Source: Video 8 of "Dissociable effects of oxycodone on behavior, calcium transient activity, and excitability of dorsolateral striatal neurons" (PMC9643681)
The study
The authors ask how acute oxycodone, a μ-opioid receptor agonist, affects mouse behavior and the activity of striatal medium-sized spiny neurons (MSNs) and cortical neurons. They use head-mounted miniature microscopes in freely moving mice, plus electrophysiology and two-photon imaging in brain slices.

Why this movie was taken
It belongs to the slice experiments done after the in vivo recordings. The 350 µm slice comes from a D1-Cre mouse given a Cre-dependent virus, so the calcium sensor GCaMP6f (brighter when calcium rises) is expressed predominantly in direct-pathway MSNs. MSNs do not fire spontaneously in slices, so the potassium channel blocker 4-AP (100 µM) was in the bath to promote activity. This recording was made after oxycodone was added; Video 7 is the recording before it. Single grayscale two-photon panel, 920 nm excitation, 40× objective. Sampling is given as 3.81 Hz, but the file's playback timing is not stated; no clock or scale bar is visible.

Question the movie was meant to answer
What calcium activity, if any, do the labelled cells show in 4-AP with oxycodone present, and how does it compare with the recording before the drug?

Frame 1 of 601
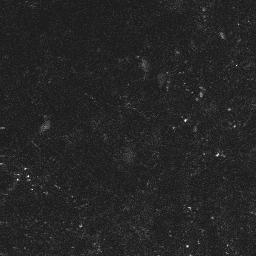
These are direct-pathway MSNs, GABAergic striatal projection neurons that carry D1 receptors and are the main cells expressing GCaMP6f here. In other work, inwardly rectifying potassium current holds MSNs at a very negative resting potential, and they fire only when convergent glutamatergic input from cortex and thalamus depolarizes them. A slice loses most of that drive. At 100 µM, 4-AP blocks Kv1-type channels, which normally delay MSN spiking, and it also prolongs terminal depolarization so that more transmitter is released. Spikes and synaptic input would then open calcium channels and NMDA receptors, and GCaMP6f would brighten in soma and dendrites.

Oxycodone is already present, so the test is whether μ receptors change this forced activity. Being Gi/o-coupled, they could act on the MSNs or reduce release from their inputs; calcium signal alone cannot separate these routes.

At the start, the labelled cells look mostly quiet: a few somata are faint, diffuse patches barely above background, with short neurite segments nearby. That fits low resting calcium, although weak expression or depth would also look dim. The small bright puncta are probably neurite fragments, boutons or autofluorescent granules. One frame cannot show whether anything is active, and comparison with the pre-drug state needs Video 7.

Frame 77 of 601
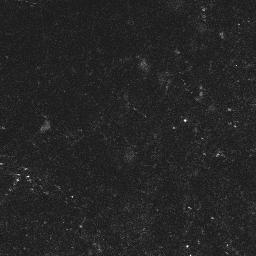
The direct-pathway MSNs stay quiet over this stretch. None of the visible somata brightens beyond the flicker of a dim, noisy recording, and no neurite lights up along its length. Despite 4-AP, these cells are probably still near rest, with too little synaptic drive to reach threshold and open many calcium channels. In other work, a burst of spikes raises GCaMP6f in the soma for about a second or more, so a sustained or repeated discharge should have shown. A single spike or brief transient could be missed between the moments sampled.

The bright puncta also hold their place and roughly their brightness, which favors autofluorescent granules or baseline sensor in neurites over boutons with changing calcium.

This silence would fit μ receptors reducing MSN excitability or glutamate release. It would equally fit infrequent firing that has simply not occurred yet, so suppression by oxycodone cannot be concluded here.

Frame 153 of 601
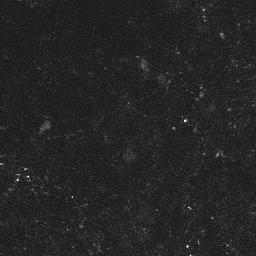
The direct-pathway MSNs remain quiet: the faint somata hold their baseline, and no dendrite brightens along its length. Small differences in the texture of a soma are no larger than the noise between neighbouring moments, so they are not calcium transients.

The neuropil is also flat. In other brain slices, 4-AP can drive synchronized discharges, and a strong shared input here would be expected to raise GCaMP6f in several MSNs and their dendrites together. No such event appears at the sampled moments, so these cells are probably neither in sustained firing nor in a prolonged shared depolarization. Subthreshold potentials, isolated spikes and brief transients between samples could still escape detection, and afferent release is invisible because the sensor is mainly in the MSNs.

The longer silence makes frequent or sustained activity less likely, but whether oxycodone causes it, or these cells were already inactive, still depends on Video 7.

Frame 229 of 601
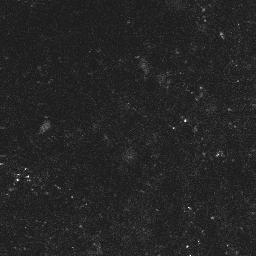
The direct-pathway MSNs show no detectable calcium event in this interval either. The faint somata stay at baseline, and the small neurite segments near them only flicker, with no rise shared between a soma and its processes.

The baseline is also steady, which adds something: these cells show no slow calcium climb, as might be expected if 4-AP were gradually depolarizing them or if they were failing in the slice. They are probably holding calcium low near rest, although a weak signal could hide a small drift. GCaMP6f is a poor reporter of any further fall from such a low level, so extra hyperpolarization through μ receptors, if present, would go unseen.

The stillness therefore describes the lack of large calcium entry, not its cause: oxycodone, weak input and unresponsive cells all remain possible.

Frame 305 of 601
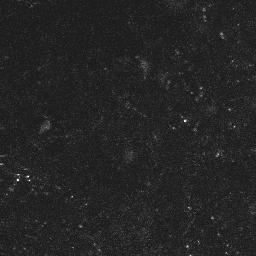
One short stretch of process produces the first clear calcium transient of the recording, while the direct-pathway MSN somata stay at baseline. The stretch lies between the neighbouring pair and the deeper soma; it rises from background over about seven frames, peaks near frame 287 at several times its usual excess over background, and is almost gone by the end of the interval. If each movie frame is one 3.81 Hz sample, the rise takes nearly 2 s and the signal stays above half its peak for about 2 s.

A small patch on the other side of the deeper soma brightens over the same frames, so the two may be parts of one cell lying mostly out of the focal plane. The slow, rounded rise differs from the abrupt onset expected of a spike burst. Local entry through NMDA receptors or calcium channels, or release from stores, could produce it. In other work, striatal neurons and astrocytes both show slow transients that persist when spikes are blocked (PMC3893197), and nothing here identifies the owner of this process.

With oxycodone present, calcium activity is therefore not absent, although no visible soma joins in.

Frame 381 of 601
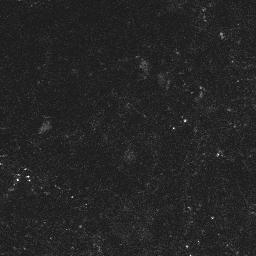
The direct-pathway MSNs stay quiet, with no somatic calcium transient detectable: the faint somata hold their shape and baseline, and none brightens together with its neurites. The short process that was active late in the previous interval has returned to baseline and does not repeat its transient. One small punctum beside the brightest one looks stronger by the end, but it fluctuates throughout and its neighbours do not follow, so noise or a slight focus change explains it as well as local calcium entry would.

The somata also show no bright, swollen, overloaded appearance of the kind seen in dying GCaMP-expressing neurons, which argues against gross calcium overload but does not prove that the cells can still fire.

One further explanation is local inhibition. 4-AP can increase GABA release as well as glutamate release, and GABA conductance could shunt excitation before MSNs reach threshold. The continued quiet therefore still cannot be assigned to oxycodone without Video 7.

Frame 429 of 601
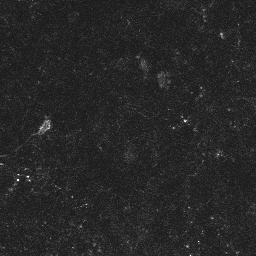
The network gives a brief shared response, and one direct-pathway MSN begins the first clear somatic transient. Its soma is at baseline two frames earlier, then brightens sharply together with a long, previously invisible dendrite. Soma and dendrite rising together fit a burst of spikes, or a strong depolarization, opening voltage-gated calcium channels, probably with NMDA receptor entry.

A second MSN, one of the neighbouring pair, rises at the same sample by far more than its usual noise. The neuropil lifts faintly across the field, and several small patches and thin processes appear where little was visible. The patchy pattern and unchanged position of the puncta argue against a tissue shift or a lamp-like brightness change. A synchronized discharge of inputs is therefore likely; in hippocampus, 100 µM 4-AP synchronizes GABAergic interneurons as well (PMC3897672), so the transmitter cannot be named here.

The active soma's rim is now brighter than its interior, whereas at rest the interior was the brighter part. A sensor-free nucleus would be dim in both states, so sensor probably fills the nucleus and nuclear calcium lags.

With oxycodone present, 4-AP can still engage several cells at once, though rarely.

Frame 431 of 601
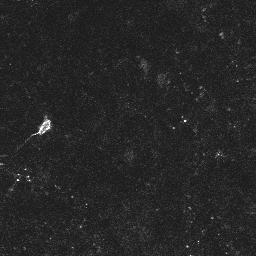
The active direct-pathway MSN is still gaining calcium: its soma rim and first stretch of dendrite are much brighter than two frames ago, and a short stub at the opposite pole is brighter too. If each frame is one 3.81 Hz sample, the rise has lasted about half a second. In other work, GCaMP6f peaks within roughly 0.1 s of a single spike, so this cell is probably firing a burst or holding a prolonged depolarization, which 4-AP would favor by slowing repolarization. The interior stays dimmer than the rim, the reverse of its resting pattern, as expected if nuclear calcium is still catching up with the cytoplasm.

Farther out, the dendrite is no brighter. Thin processes, with more membrane per volume, load and clear calcium faster than the soma, though noise or focus could contribute.

The neighbouring MSN and the diffuse neuropil signal are falling but remain above baseline, together with several of the small patches. This decay over successive samples is what a brief GCaMP6f transient should show, so it strengthens the reading of a shared event. The cells differ in what follows: most are already recovering, while this one continues to load.

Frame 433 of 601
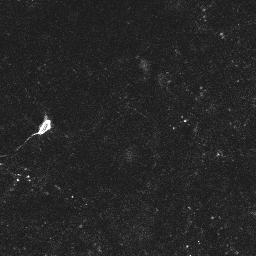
The active direct-pathway MSN keeps loading calcium, so its discharge has probably continued rather than ended with the first spikes. Its soma is clearly brighter than in the previous note and the rim is now close to display white, so part of any further rise would be hidden. The interior is narrower but still dimmer than the rim, which fits nuclear calcium continuing to trail the cytoplasm.

The stub at the opposite pole has become a tapering second process, so calcium is rising in processes at both ends of the cell, as expected if spikes back-propagate from the soma. The long dendrite is also brighter and traceable farther out, so the lack of distal gain two frames ago was probably noise or focus.

The neighbouring MSN is now within noise of baseline, and the field-wide signal has almost gone. The shared event was therefore brief, about a second at one sample per frame, while this cell's response outlasts it. Stronger synaptic drive, higher excitability or slower calcium clearance in this cell could explain the difference.

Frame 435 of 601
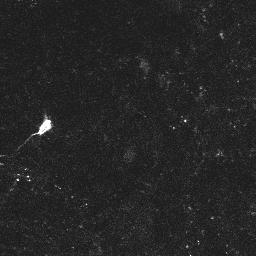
The active direct-pathway MSN is still accumulating calcium in its soma, so entry probably still exceeds clearance. The dim interior has nearly filled in, rising steeply within two frames while the surrounding cytoplasm was already near display white. Nuclear calcium has probably caught up, about a second after the rim began to rise, although clipping of the rim exaggerates the match. If each frame is one 3.81 Hz sample, the rise has lasted about 1.6 s, which favors continued spiking or a prolonged depolarization over one brief spike. Release from internal stores could add to it, but cannot be separated here.

The processes do not follow the soma upward. The long dendrite stays lit without brightening, and the process at the opposite pole holds its level. Thin processes may already balance entry against extrusion while the larger soma keeps loading.

The other somata and the neuropil are back at baseline, so the prolonged phase belongs to this cell alone.

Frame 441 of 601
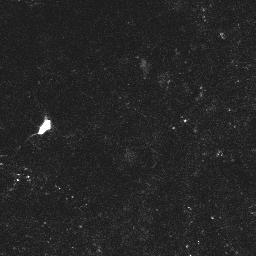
The active direct-pathway MSN has probably slowed or stopped its discharge near the end of this interval. Calcium keeps building at first: the saturated outline of the soma widens, and the process at the opposite pole reaches its brightest. Then the soma and both processes turn down in the last two frames. The long dendrite falls most, losing over half of its added signal and keeping only a faint proximal stretch, while the soma gives up only a little and stays largely clipped.

If each frame is one 3.81 Hz sample, the dendritic drop takes about half a second, which suits GCaMP6f once calcium is cleared. Extrusion is faster relative to volume in a thin process, so the dendrite should recover more quickly even if entry stops everywhere at once. Because soma and both processes turn down together, an end to firing explains the change more simply than failing back-propagation with continued somatic spiking. The bright puncta hold, which argues against a large focus shift. The other somata stay at baseline.

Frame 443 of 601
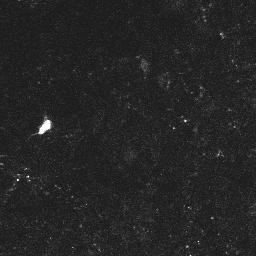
The active direct-pathway MSN keeps its soma heavily loaded with calcium, while its processes weaken further, as expected if strong firing has eased and clearance now leads in the thin branches. The long dendrite has not lit up again: its first stretch is thinner and a little dimmer, so calcium there is low rather than absent. The process at the opposite pole has also faded to a weak patch, making it less likely that the dendrite alone slipped out of focus.

The soma is still clipped, but its saturated outline draws in again, a second step down after the turn in the previous note. Somatic calcium is therefore probably falling, though more slowly than in the branches. A larger soma with less membrane per volume should clear more slowly, and weak residual spiking could also sustain it. The other somata stay at baseline.

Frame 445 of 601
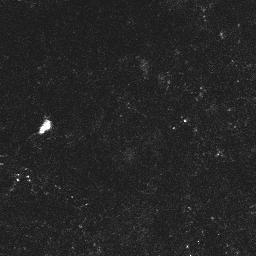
The active direct-pathway MSN is now clearing calcium from its soma as well as its processes, so its strong discharge has probably ended. The soma is still largely clipped, but its saturated area has narrowed again, its edges have softened and faint grey texture appears within it. A further step in the same direction makes the somatic fall more secure.

The long dendrite loses much of its remaining proximal signal and keeps only a trace near the soma, while the process at the opposite pole stays a weak patch. All compartments began to fall together, but the branches are nearly empty while the soma is still bright. That difference in speed fits pumps and exchangers acting on thin branches with much membrane per volume. The steady bright puncta argue against a large focus shift, though a small tilt or drift could contribute.

The other somata stay at baseline, so after the shared onset only this cell remains loaded. Its firing has not visibly recruited neighbours, as expected for a GABAergic neuron.

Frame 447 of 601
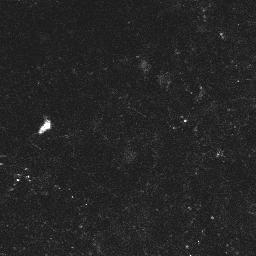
The active direct-pathway MSN continues to clear calcium from its soma, with no sign of renewed strong firing. Its saturated area narrows again, and grey patches now break up the white at both tapered ends. The ends and edges probably drop below display white first partly because they were less bright at rest and hold less sensor in the imaged volume; while the center is clipped, their rates of fall cannot be compared.

The long dendrite stays near background, with only a short trace at the soma, and the process at the opposite pole remains a weak patch. A new burst should have relit them, as the first did.

If each frame is one 3.81 Hz sample, the soma has been bright for nearly 5 s. That is long for GCaMP6f after a brief burst and suggests a large calcium load, perhaps prolonged by buffering or weak residual spiking. The other somata show no transient.

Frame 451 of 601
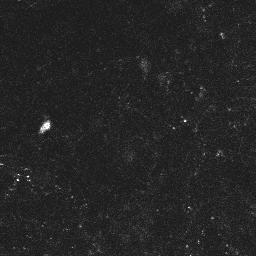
The active direct-pathway MSN is still clearing its somatic calcium, slowly and without visible interruption. More of the soma has dropped below display white: grey now runs through the lower half and the tapered ends, leaving a smaller saturated core. The last trace of the long dendrite at the soma has also gone, and the process at the opposite pole is only a faint smudge, so there is no sign of a new burst invading the branches.

If each frame is one 3.81 Hz sample, about 1 s has passed, yet the soma remains far above its starting level. Pumps and exchangers are probably working against a large load. Mitochondria can take up calcium during strong firing and release it slowly afterward, which could prolong this tail, as could weak residual spiking. The core is no dimmer than the rim, so the onset pattern of bright edge and dim interior has not come back.

The other somata stay at baseline.

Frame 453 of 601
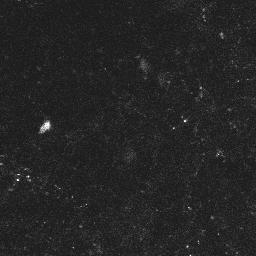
The active direct-pathway MSN keeps lowering its somatic calcium, gradually and with no rebound, so clearance still outpaces any remaining entry. Speckled grey has spread through the lower half of the soma, and the saturated core has shrunk toward the end that gives rise to the process at the opposite pole from the long dendrite. That process is now barely above background, and the long dendrite has not relit, which argues against a new burst.

The interior is now clearly brighter than the edge, the reverse of the onset pattern. A similar, smaller bias existed at rest, where the thicker middle of the cell holds more sensor, but a nucleus that loaded late and clears late would add to it. Noise and the few remaining clipped spots keep this tentative.

The other somata stay at baseline, so the long recovery is confined to this cell.

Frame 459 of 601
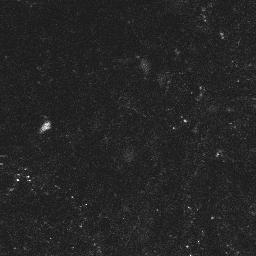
The active direct-pathway MSN goes on clearing calcium, and most of its soma has now dropped below display white. The saturated core breaks into a few small spots along the cell, while the lower tapered end dims and shrinks. The decline is gradual, with no upward step to suggest a new burst.

If each frame is one 3.81 Hz sample, the soma has been bright for roughly 8 s and is still far above its starting level. GCaMP6f's own off-rate is too fast to explain this, so somatic calcium has probably stayed raised, through slow clearance of a large load, mitochondrial release or weak residual spiking. With clipping largely gone, a new burst would be easier to see in the soma itself.

The long dendrite stays dark. A faint patch remains off the opposite pole, too weak to count as renewed entry. The other somata stay at baseline, and the puncta only flicker.

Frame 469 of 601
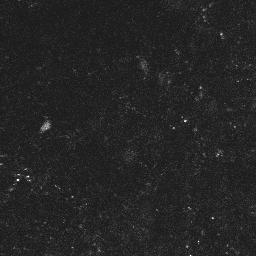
The active direct-pathway MSN continues its slow somatic recovery: the white spots left at the last note fade to mid-grey, with one small bright spot near the lower edge that may be a granule or noise. There is no upward step and the long dendrite stays dark, so clearance still outpaces any entry. If each frame is one 3.81 Hz sample, the event has lasted about 10 s and the soma is still well above baseline.

With clipping gone, the soma's interior is brighter than its edge, somewhat more so than at rest, whereas the edge led at onset. This order fits sensor inside the nucleus, with nuclear calcium rising after cytoplasmic calcium and clearing later. In cultured hippocampal neurons calcium crosses the nuclear envelope without a measurable delay (PMC1950097), so a lag here might instead reflect diffusion through a buffered soma, and a focus shift could still contribute.

The faint patch off the opposite pole barely changes, and the other somata stay at baseline.

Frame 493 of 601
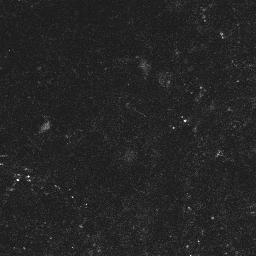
The active direct-pathway MSN is nearing the end of its recovery: somatic calcium falls smoothly, without an upward step or renewed dendritic signal. If each frame is one 3.81 Hz sample, this interval lasts about 6 s and the event about 17 s, and the decline follows a time constant of roughly 4.5 s. The soma has dimmed to a grey patch, still somewhat brighter than its neighbours. The bright spot near its lower edge did not persist, so it was noise rather than a granule.

The cell has not visibly fired another strong burst, even though 4-AP is still present. Calcium-activated potassium channels such as SK, which 4-AP should largely spare at this dose, could help hold it below threshold; fading synaptic input would do the same. Calcium imaging cannot separate these, and isolated spikes could be hidden in the tail.

One of the neighbouring pair shows a slightly clearer rim at the end, too small and brief to count as a transient. The other somata stay at baseline, so nothing has followed the shared onset except this cell's long recovery, with oxycodone's role unresolved.

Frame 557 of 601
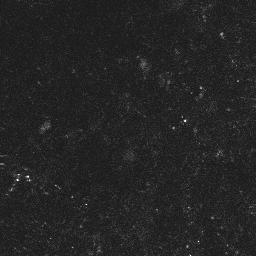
The active direct-pathway MSN finishes recovering, and no cell starts a new discharge. Its soma reaches its pre-event level in the first half of the interval and then holds near or slightly below it, about as bright as the first of the neighbouring pair. If each frame is one 3.81 Hz sample, the return to rest took a little over 20 s from onset. It looks slow here only because little signal was left: it is the end of the same smooth decay, so no separate, slower calcium source is needed to explain it. The slight dip below the starting level is probably focus drift or bleaching, not calcium.

The cell's return toward rest shows that it could still clear a large load, so the long event was probably a strong discharge rather than the irreversible calcium overload of a dying neuron. The clearer rim on one of the neighbours did not last, confirming it was no transient. The puncta also hold steady.

The record so far holds one slow transient in a process and one shared network event with a prolonged response in one cell, over roughly 2.4 minutes. That is sparse for 4-AP and would suit suppression by oxycodone, but Video 7 is needed to show whether activity fell.

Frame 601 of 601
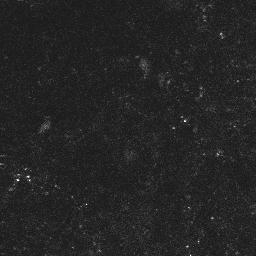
The direct-pathway MSNs end the recording quiet. The MSN that discharged holds a patchy grey soma with no relit dendrite, so its calcium is at or near rest; no other soma rises, and the puncta only flicker.

If each frame is one 3.81 Hz sample, the whole record of about 2.6 minutes holds two events: one slow transient in a process, and one brief shared event that became prolonged in a single MSN. With oxycodone present, 4-AP can therefore still drive MSNs strongly, but rarely.

Video 7 shows the same field before the drug, at similar length and sensitivity, and is far more active. There this MSN makes about twenty abrupt calcium steps, many before it has recovered from the last; the responsive neighbour fires five times, each larger than its single response here; and the same process is active five times. Activity in these cells thus fell. No shared field-wide event appears in Video 7.

Reduced glutamate release fits, since μ agonists depress some cortical and thalamic inputs to dorsolateral MSNs (PMC5882774), as does reduced MSN excitability. Rundown with time is not excluded, because neither movie includes a vehicle or washout.

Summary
Direct-pathway MSNs rest at a very negative potential and need strong excitation to fire. By blocking potassium channels, 4-AP should favor transmitter release and spiking, and GCaMP6f reports the resulting calcium entry. Times assume one movie frame per 3.81 Hz sample.

No labelled soma shows a clear transient for about the first 112 s. The first event is in a short process, which rises slowly from about frame 281, peaks near 287 (about 75 s) and fades by about 307. At frame 429 (about 112 s) a brief shared event follows: one MSN, a neighbouring MSN, several small patches and the diffuse neuropil rise together. All but the first recover within about a second. That MSN keeps loading its soma, long dendrite and a process at the opposite pole until about frame 439 (115 s), probably during a burst or prolonged depolarization. All three then turn down together; the dendrite empties in 2–3 s, while the soma declines with a time constant of about 4.5 s and is back at its starting level by about frames 510–530.

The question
With oxycodone and 4-AP present, activity is sparse: one slow transient in a process and one shared event, prolonged in a single MSN. The drug therefore does not abolish MSN calcium activity. Video 7, the same field before the drug, is much busier over the same number of frames: the main MSN makes about twenty abrupt calcium steps against one here, its neighbour five larger transients against one weak one, and the same process five slow transients against one. Activity in these cells clearly fell. This fits μ-receptor depression of inputs to dorsolateral MSNs (PMC5882774) or a direct action on MSNs, which the movies cannot separate. It is one field, without vehicle or washout, so rundown or a slow effect of 4-AP is not excluded, and single spikes could be missed.

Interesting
The only field-wide event is in the oxycodone recording; none as large occurs in Video 7. I am fairly sure the event is real, because it is patchy, decays over successive samples and comes without a tissue shift, but one event does not show that the drug promotes synchrony. It could be a 4-AP-driven glutamatergic or GABAergic discharge (in hippocampus, 4-AP synchronizes GABAergic interneurons; PMC3897672). Longer recordings with and without oxycodone, plus glutamate or GABA receptor blockers, would test it.

The main MSN recovers slowly, but it does so in Video 7 too, with time constants of about 4.5–9 s, whereas the neighbour falls by half in about a second there. Slow clearance therefore looks like a property of this cell, not an effect of oxycodone. Strong buffering by abundant sensor, mitochondrial release or residual spiking could explain it. Cell-attached recording during imaging would separate firing from clearance.

The soma's edge brightens before its interior, which then stays relatively bright during recovery. At rest the interior is already the brighter part, so sensor probably fills the nucleus, and nuclear calcium may rise and fall late. In cortex, nucleus-filling GCaMP is associated with altered responses (PMC9699699), which might also bear on the slow recovery. Confidence is low to moderate, given noise, clipping and focus. Separate nuclear and cytoplasmic sensors, imaged at lower gain, would test it.

